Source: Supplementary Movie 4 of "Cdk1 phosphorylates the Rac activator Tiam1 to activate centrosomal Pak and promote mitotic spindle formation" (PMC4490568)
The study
The authors use MDCK II cells (a dog kidney epithelial line) to ask how the Rac activator Tiam1 and the kinases Pak1 and Pak2 bear on centrosome separation and mitosis. They deplete these proteins with siRNA and also treat cells with monastrol, an inhibitor of the kinesin Eg5, a microtubule motor used in centrosome separation.

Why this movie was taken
It is the Tiam1 siRNA example in a set that also has non-targeting control, Pak1 and Pak2 siRNA cells. Cells were transfected for 2 days, then given 25 µM monastrol and filmed by time-lapse confocal microscopy (40x water lens). Left panel: α-tubulin-RFP (microtubules), grey. Middle: histone-2B-GFP (chromatin), grey. Right: merge, with tubulin shown green and histone blue. Frames are 5 min apart; the printed clock (hr:min) runs from -01:05 to 02:35. What time zero marks is not stated in the caption; it may be the start of prophase, judged by chromosome condensation. No scale bar is seen.

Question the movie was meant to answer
What do the chromosomes and microtubules of a Tiam1 siRNA cell do over time in monastrol, and does the cell align its chromosomes?

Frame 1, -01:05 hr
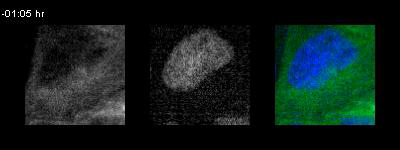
This MDCK II cell is still in interphase, about an hour before the clock's zero. Its H2B-GFP chromatin fills a smooth-edged, oval nucleus with fine, even texture and no condensed threads, so the DNA is still decondensed. α-Tubulin-RFP is spread through the cytoplasm as a diffuse, faintly fibrous network that is largely excluded from the nucleus. Tubulin is somewhat brighter beside a shallow dent in the nucleus, where the centrosomes may sit, but no distinct aster is resolved. Part of a neighbour's nucleus lies at the edge of the field.

Normally, duplicated centrosomes move apart around prophase and organise a bipolar spindle. Eg5, a tetrameric plus-end-directed kinesin, drives this by sliding antiparallel microtubules apart, and kinetochore attachment to both poles then lets chromosomes align. In other work, strong Eg5 inhibition leaves the poles together, with chromosomes ringed around a monopolar aster. Earlier MDCK work suggested that Tiam1–Rac signalling opposes Eg5's outward force, so losing Tiam1 might let residual Eg5 activity, or other motors, separate the poles in 25 µM monastrol. The test is whether this cell stays monopolar or becomes bipolar and aligns its chromosomes. Nothing yet shows which, nor how completely Tiam1 was depleted.

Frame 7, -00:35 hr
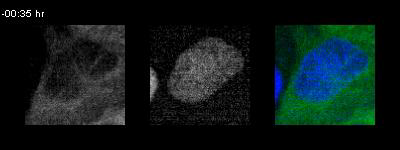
The cell is still in interphase, probably late G2: its nucleus is enlarging, and its microtubule-organising centre can now be placed more firmly. The nucleus covers about a fifth more area than at -01:05 while its H2B thins and total H2B signal barely changes, so the same chromatin is spreading in a swelling or flattening nucleus. Between -00:55 and -00:40, α-tubulin gathers in a small focus at the nuclear dent, most point-like at -00:45, supporting the earlier suggestion that the centrosomes lie there. A single focus fits an unseparated pair, but a second centrosome could be out of plane.

By -00:35 the focus is no longer distinct. Tubulin now overlaps much of the nucleus, with a thin strand crossing the more tubulin-poor part, while the dent has become shallower. Microtubules probably run over or under the nucleus, or along a fold in its envelope; a small focal shift could also reveal them. This is not evidence of envelope breakdown: H2B remains finely textured within a smooth, sharp boundary, with no condensed threads. Monastrol therefore has not yet been tested against a mitotic spindle in this cell.

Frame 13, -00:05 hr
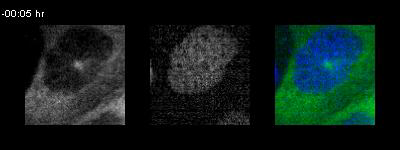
The cell is probably approaching prophase, with its microtubule-organising centre becoming more active. The α-tubulin focus comes and goes at first: it reappears at -00:25 with a fibre beside it and weakens at -00:20. From -00:15 it is seen in every frame, shows short radiating fibres at -00:10, and is most compact and brightest at -00:05. This is probably centrosome maturation: in other cells, Plk1 and Aurora A help expand the pericentriolar material in late G2 and prophase, recruiting more γ-tubulin to nucleate microtubules. The evidence is still modest, because against the cytoplasm the focus at -00:15 and -00:10 is no stronger than the one at -00:45, and H2B dims at -00:10 to -00:05 as if focus had shifted.

The aster overlaps the nucleus, so the centrosomes probably sit on the envelope or in its fold. The nucleus has stopped enlarging since about -00:25 and has become rounder. H2B still fills a bounded nucleus from which most tubulin is excluded, so the envelope seems intact, and its texture is no coarser than before, so condensation is not yet detectable. One focus is resolved, consistent with an unseparated pair, but it is too early to attribute that to monastrol.

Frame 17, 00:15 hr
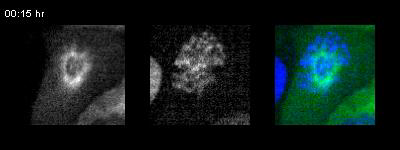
The cell separates its centrosomes during prophase despite monastrol, then enters prometaphase. The tubulin focus becomes a close doublet at 00:00 and two asters at 00:05; their spacing doubles by 00:10 to about two thirds of the nucleus's width, roughly across its short axis, as H2B coarsens with condensation. The earlier single focus was therefore probably an unseparated pair, and the drug did not block this step. Residual Eg5 activity or envelope-anchored dynein could drive the movement. In the study's control movie, tubulin stays in a single aster at one side of the nucleus up to envelope breakdown, so early separation fits weakened opposition after Tiam1 loss, though one cell of each kind cannot prove it.

By 00:15 the envelope has probably broken down: tubulin occupies the former nuclear space, H2B forms separate clumps, and cytoplasmic tubulin has dimmed, consistent with polymer and free tubulin redistributing to the spindle. Microtubules form a hollow, elongated ring among scattered chromosomes. The ring is about as long as the asters were far apart and lies along nearly the same line, so the poles probably sit near its ends, bowed microtubules between them. Two points are not distinct, so poles above and below this plane remain possible; alignment is not established.

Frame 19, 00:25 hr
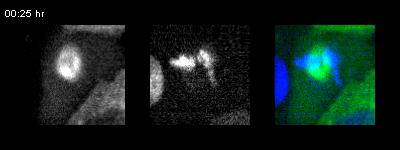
The cell is condensing its scattered microtubule ring into a compact spindle and drawing the chromosomes in around it, so monastrol has not prevented spindle assembly or chromosome capture. At 00:20 α-tubulin forms a shorter, dense ring that is still hollow, and H2B clumps curve around most of it, sparsest at one end. A monopole is less likely: in the study's control movie the monopole is a solid tubulin star inside a closed chromosome ring. In HeLa cells with separated centrosomes, early prometaphase chromosomes form an open crescent around bent, interdigitating microtubules, whereas monastrol monopoles give a circle (PMC5832872). The shortening could mean that the poles have partly drawn together, or that the spindle has tilted.

By 00:25 tubulin fills most of an oval, brightest toward one end. H2B has tightened into two bright masses across its middle, one reaching outward and the other trailing a tail along the spindle's flank. Kinetochore capture, with dynein and CENP-E transport, probably drives this gathering. A band across the oval's long axis suggests an early bipolar spindle, yet two focused poles are not resolved. The gap and the tail show that alignment is incomplete.

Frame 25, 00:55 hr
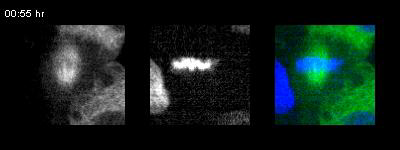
The cell aligns its chromosomes on what is very probably a bipolar spindle, despite monastrol. By 00:30 the two H2B masses have joined into one band across the spindle and the trailing tail is gone, so gathering was fast. Refinement is slower: the band stays ragged through 00:45, a small separate H2B body shows toward one pole at 00:40, probably a chromosome not yet congressed or one caught by a focal shift, and the band bows at 00:50. It is straight and compact at 00:55, with a faint extension at one end. α-Tubulin extends to both sides of this plate, along an axis roughly perpendicular to it, so kinetochores are probably bioriented and pulled from opposite poles. The tubulin oval is also about a quarter longer by 00:35 than at 00:25, so lasting pole collapse is unlikely, although the poles themselves remain blurred.

The plate turns by about 20°, mostly between 00:45 and 00:50, probably because astral microtubules and cortical dynein rotate the spindle. Spindle tubulin dims at 00:45–00:50 and fully recovers by 00:55, and adjoining cells dim with it at 00:45, so this is mainly focal. Sister chromatids have not separated; a few unsatisfied kinetochores could still hold the checkpoint on. Alignment fits weakened opposition to residual Eg5 after Tiam1 loss: in the study's control movie the chromosomes are still ringed around a monopole at this clock time.

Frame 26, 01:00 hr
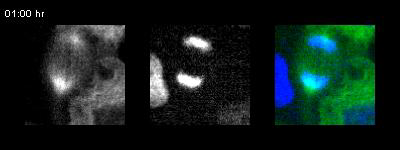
The cell has entered anaphase, so its spindle checkpoint has been satisfied in monastrol, roughly 45 minutes after the probable envelope breakdown. Within five minutes the H2B plate splits into two compact, similar-sized masses moving apart along the spindle axis. In other cells, APC/C-Cdc20 triggers this by destroying securin and cyclin B, freeing separase to cut cohesin.

α-Tubulin now concentrates at both ends, brightly beside one chromatid set and weakly beside the other, with faint fibres between. This confirms the bipolarity inferred at 00:55; the weaker pole may lie partly out of plane. Shortening kinetochore fibres probably moved the chromatids: the set near the bright pole bows toward it, with its edges trailing. Pole separation may add to the movement, but the earlier poles were too blurred to measure it. No lagging chromatin is resolved between the sets, so segregation looks clean in this plane. Furrowing is not yet evident.

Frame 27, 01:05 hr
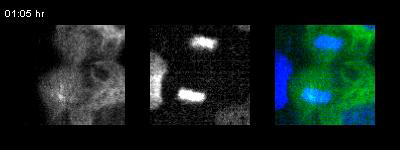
The cell is in late anaphase and has begun cytokinesis in monastrol. The two H2B sets are about 40% farther apart than five minutes ago and have straightened from bowed masses into compact, near-parallel bars, so the trailing chromosome arms have caught up. No chromatin bridge or laggard is resolved between them. Some of this travel is probably anaphase B, driven by cortical dynein pulling on astral microtubules and by central-spindle sliding, but the poles are too faint to measure their separation.

The cell outline, shown by α-tubulin, now narrows between the sets into two lobes. Presumably, RhoA activated by Ect2 at the equator is contracting an actomyosin ring. Tubulin has lost its bright polar caps and spread through both lobes, with only a weak focus left beside one set, as expected if spindle microtubules disassemble when Cdk1 activity falls, though focus may contribute. The lobe beside the neighbour has swelled against it. That neighbour's nucleus was already slightly hollowed where it faced the dividing cell and is now more sharply notched, probably by pressure. A bundled midzone is not yet resolved.

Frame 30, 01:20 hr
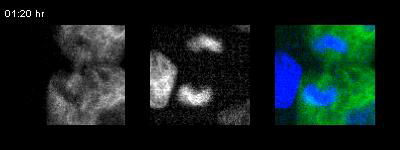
The cell has passed into telophase and is building two daughter nuclei joined by a narrow bridge. The chromatid sets are farthest apart at 01:10, only slightly beyond 01:05, and by 01:20 lie about 10% closer, so spindle elongation is over. The daughters may be settling back as the furrow closes and they begin to re-spread, though tilt could shorten the measured gap. H2B then dims and its edges soften while the neighbour's nucleus stays bright, so the chromatin is probably decondensing rather than bleaching, though focus may add to the uneven dimming in one daughter. α-Tubulin now leaves a dark zone over the chromatin, best seen in the daughter beside the neighbour, which suggests a re-forming envelope.

Furrow closure compacts the midzone: at 01:15 microtubules form a distinct bundle through the constriction, fainter but still traceable at 01:20. In other cells, PRC1 and centralspindlin organise this into a midbody. Both nuclei curve around it, concave toward the bridge, perhaps because midzone bundles hinder them. As that daughter draws back, the neighbour's nucleus flattens its notch from 01:10 and bulges into the space by 01:20, supporting the pressure explanation. Abscission is not shown.

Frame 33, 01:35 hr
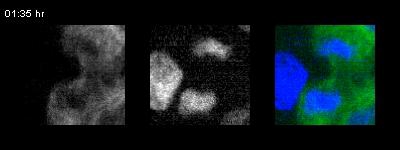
The daughters are rebuilding interphase nuclei, and the one beside the neighbour is further along. Its H2B mass fills out from a crescent into a broader, more even nucleus, leaving only a shallow notch facing the bridge. Chromatin decondensation and import-driven swelling within a re-formed envelope probably cause this. Dark, tubulin-poor areas over both nuclei support envelope re-formation, but the other daughter's nucleus stays narrow and elongated, perhaps because of its tilt or focus.

The midzone bundle is lost from view by 01:25 as α-tubulin dims generally, so disassembly and a focal change cannot be separated. By 01:35 tubulin runs more continuously between the daughters, beside a smooth, rounded cleft, and the furrow's far side is no longer distinct. The daughters are probably re-spreading against each other; partial furrow regression is less likely but not excluded, since no membrane is labelled. The nuclei stay about equally far apart, and abscission remains unresolved. The neighbour's nucleus shifts along with the daughters, so its movement here adds little to the pressure explanation.

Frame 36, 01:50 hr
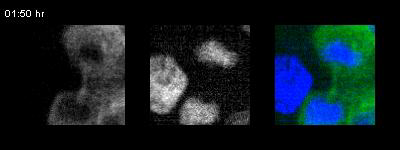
The daughters remain linked by microtubules while their nuclei continue to recover. A narrow α-tubulin strand becomes clear along the cleft by 01:40, is sharpest at 01:45 and flares into the daughter beside the neighbour; it persists, fainter, at 01:50. This is probably the intercellular bridge, so the bundle's loss at 01:25 was at least partly focal, and the furrow regression considered at 01:35 is now less likely. The dimmer tubulin behind the strand may belong to an adjoining cell, though the strand could also be a cell edge without a membrane label. No midbody gap or abscission is resolved.

Tubulin is now more sharply excluded from the far daughter's nucleus, supporting a sealed envelope. Its H2B mass stays elongated but widens steadily and covers about 40% more area than at 01:35; its total in-plane H2B rises too, so part of this gain is chromatin coming into the focal plane. The other nucleus is fuller, with a shallow notch still facing the bridge. The nuclei sit slightly farther apart, probably as the daughters re-spread; the larger shift at 01:50 is shared by the neighbour, so it is drift.

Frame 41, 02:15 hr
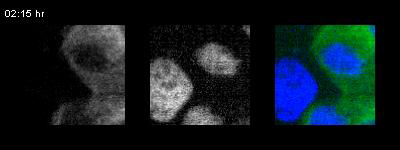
The far daughter's nucleus finishes catching up with its sister's, completing most of the return to interphase shape. Its widening, under way since about 01:30, continues at a steady pace: it gains area in every frame from 01:50, is an oval by 02:10 and nearly stops growing by 02:15. The tubulin-free zone over it grows to match, supporting continued decondensation and import-driven swelling. Its total in-plane H2B has about doubled since 01:30, however, which decondensation alone would not produce, so the nucleus has probably also tipped flat or moved into focus as its cell re-spreads. The sister's nucleus loses its notch but drifts partly out of view along with the neighbour, so the distance between daughters cannot be followed.

The far daughter's margin straightens, turning the rounded cleft into a sharp angle. The neighbour, whose tubulin signal is very weak, probably fills the cleft as a wedge while the daughters spread against each other.

The α-tubulin strand fades at 01:55 and afterwards merges with the cleft edge, so its identification as the intercellular bridge at 01:50 is less secure; it may have been a cell margin. Abscission remains unresolved.

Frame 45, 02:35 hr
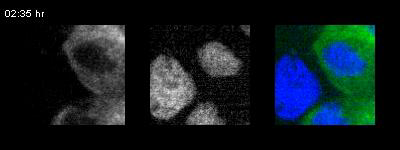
The daughters are settling into interphase as flattened neighbours, with no new cell-cycle event. The far daughter's nucleus stays a smooth oval and fills out only slightly, so most of its recovery was over by 02:10–02:15. Its α-tubulin is now a sharper rim around a well-defined nuclear exclusion zone, consistent with an interphase array, though brightness flickers between frames. From about 02:25 its margin bows slightly outward into the cleft, probably as the cell re-spreads against the neighbour. Tubulin is dimmer where the daughters meet, which fits a boundary between them, but no midbody is resolved and abscission remains unproven. The sister's nucleus stays cut off by the field's edge, moving in and out of view with drift.

The movie ends with one nucleus per daughter and no micronuclei visible in this plane. This cell therefore aligned and segregated its chromosomes in monastrol, whereas the study's control cell is still monopolar at the same clock time. That contrast is expected if Tiam1 loss lowers the need for Eg5, but one cell per condition, without a depletion measurement, cannot prove that cause.

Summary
A cell divides its chromosomes by separating duplicated centrosomes, building a bipolar microtubule array and attaching sister kinetochores to opposite poles. This Tiam1 siRNA cell did so in 25 µM monastrol. It began in interphase (-01:05), its nucleus enlarging until about -00:25, then concentrated α-tubulin at one centrosomal focus (-00:05), which became a doublet at 00:00 and two well-spaced asters across the nucleus by 00:10. The envelope had probably broken down by 00:15, when microtubules formed a hollow ring among scattered chromosomes. The ring condensed into a compact spindle by 00:25. Chromosomes gathered into a ragged band by 00:30 and a tight plate by 00:55. Anaphase was visible at 01:00, with tubulin beside both chromatid sets, and furrowing at 01:05. The sets were farthest apart at 01:10, and a midzone bundle appeared at 01:15. The nuclei then decondensed and swelled, one daughter's sooner than the other's, which widened gradually to a plateau at about 02:10–02:15. Abscission was never resolved.

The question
Yes: this cell aligned its chromosomes and then segregated them. After an early ring stage (00:15–00:20), the chromosomes formed a band by 00:30 and a straight plate by 00:55. The two chromatid sets at 01:00, each with tubulin on its outer side, show that the spindle was bipolar, and no lagging chromatin is visible. The study's control movie ends differently: tubulin stays in one aster up to envelope breakdown, and the chromosomes remain ringed around a solid monopole for more than seven hours. The contrast fits the idea that Tiam1–Rac signalling counteracts centrosome separation (PMC8075378), so that losing it lowers the need for Eg5. The movie answers clearly what this cell did but only partly why: each movie follows one cell, and neither Tiam1 depletion nor Eg5 inhibition is measured. It also cannot show how often such cells align.

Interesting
First, two asters stood apart at 00:10, yet at 00:15 tubulin formed a single hollow ring. The ring was about as long as the asters were far apart and lay along nearly the same line, and it was hollow where the control's monopole is solid. An early bipolar spindle of bowed microtubules, as in the prometaphase rosette of HeLa cells (PMC5832872), is therefore more likely than full pole collapse; confidence is moderate, because the ring then shortened and could also have been tilted. Z-stacks with a centrosome marker would distinguish these.

Second, the daughters' nuclei recovered unequally: one was broad by 01:35, while the other widened steadily until about 02:10–02:15. This could reflect unequal nuclear import or spreading, but the slower nucleus's in-plane H2B about doubled meanwhile, so tilt or focus explains at least part of it, and confidence in a true difference is low. Three-dimensional nuclear volumes and an import reporter would test it in several cells.

Third, the neighbour's nucleus, already slightly hollowed, became more sharply notched as the dividing cell's lobe swelled against it at 01:05; it flattened from 01:10 and bulged outward by 01:20. Division probably presses on neighbours; confidence is moderate, because the nucleus may also have moved through focus. Membrane and lamin labels, with softened cortical contractility in mosaic cells, would test whether pressure deforms it.

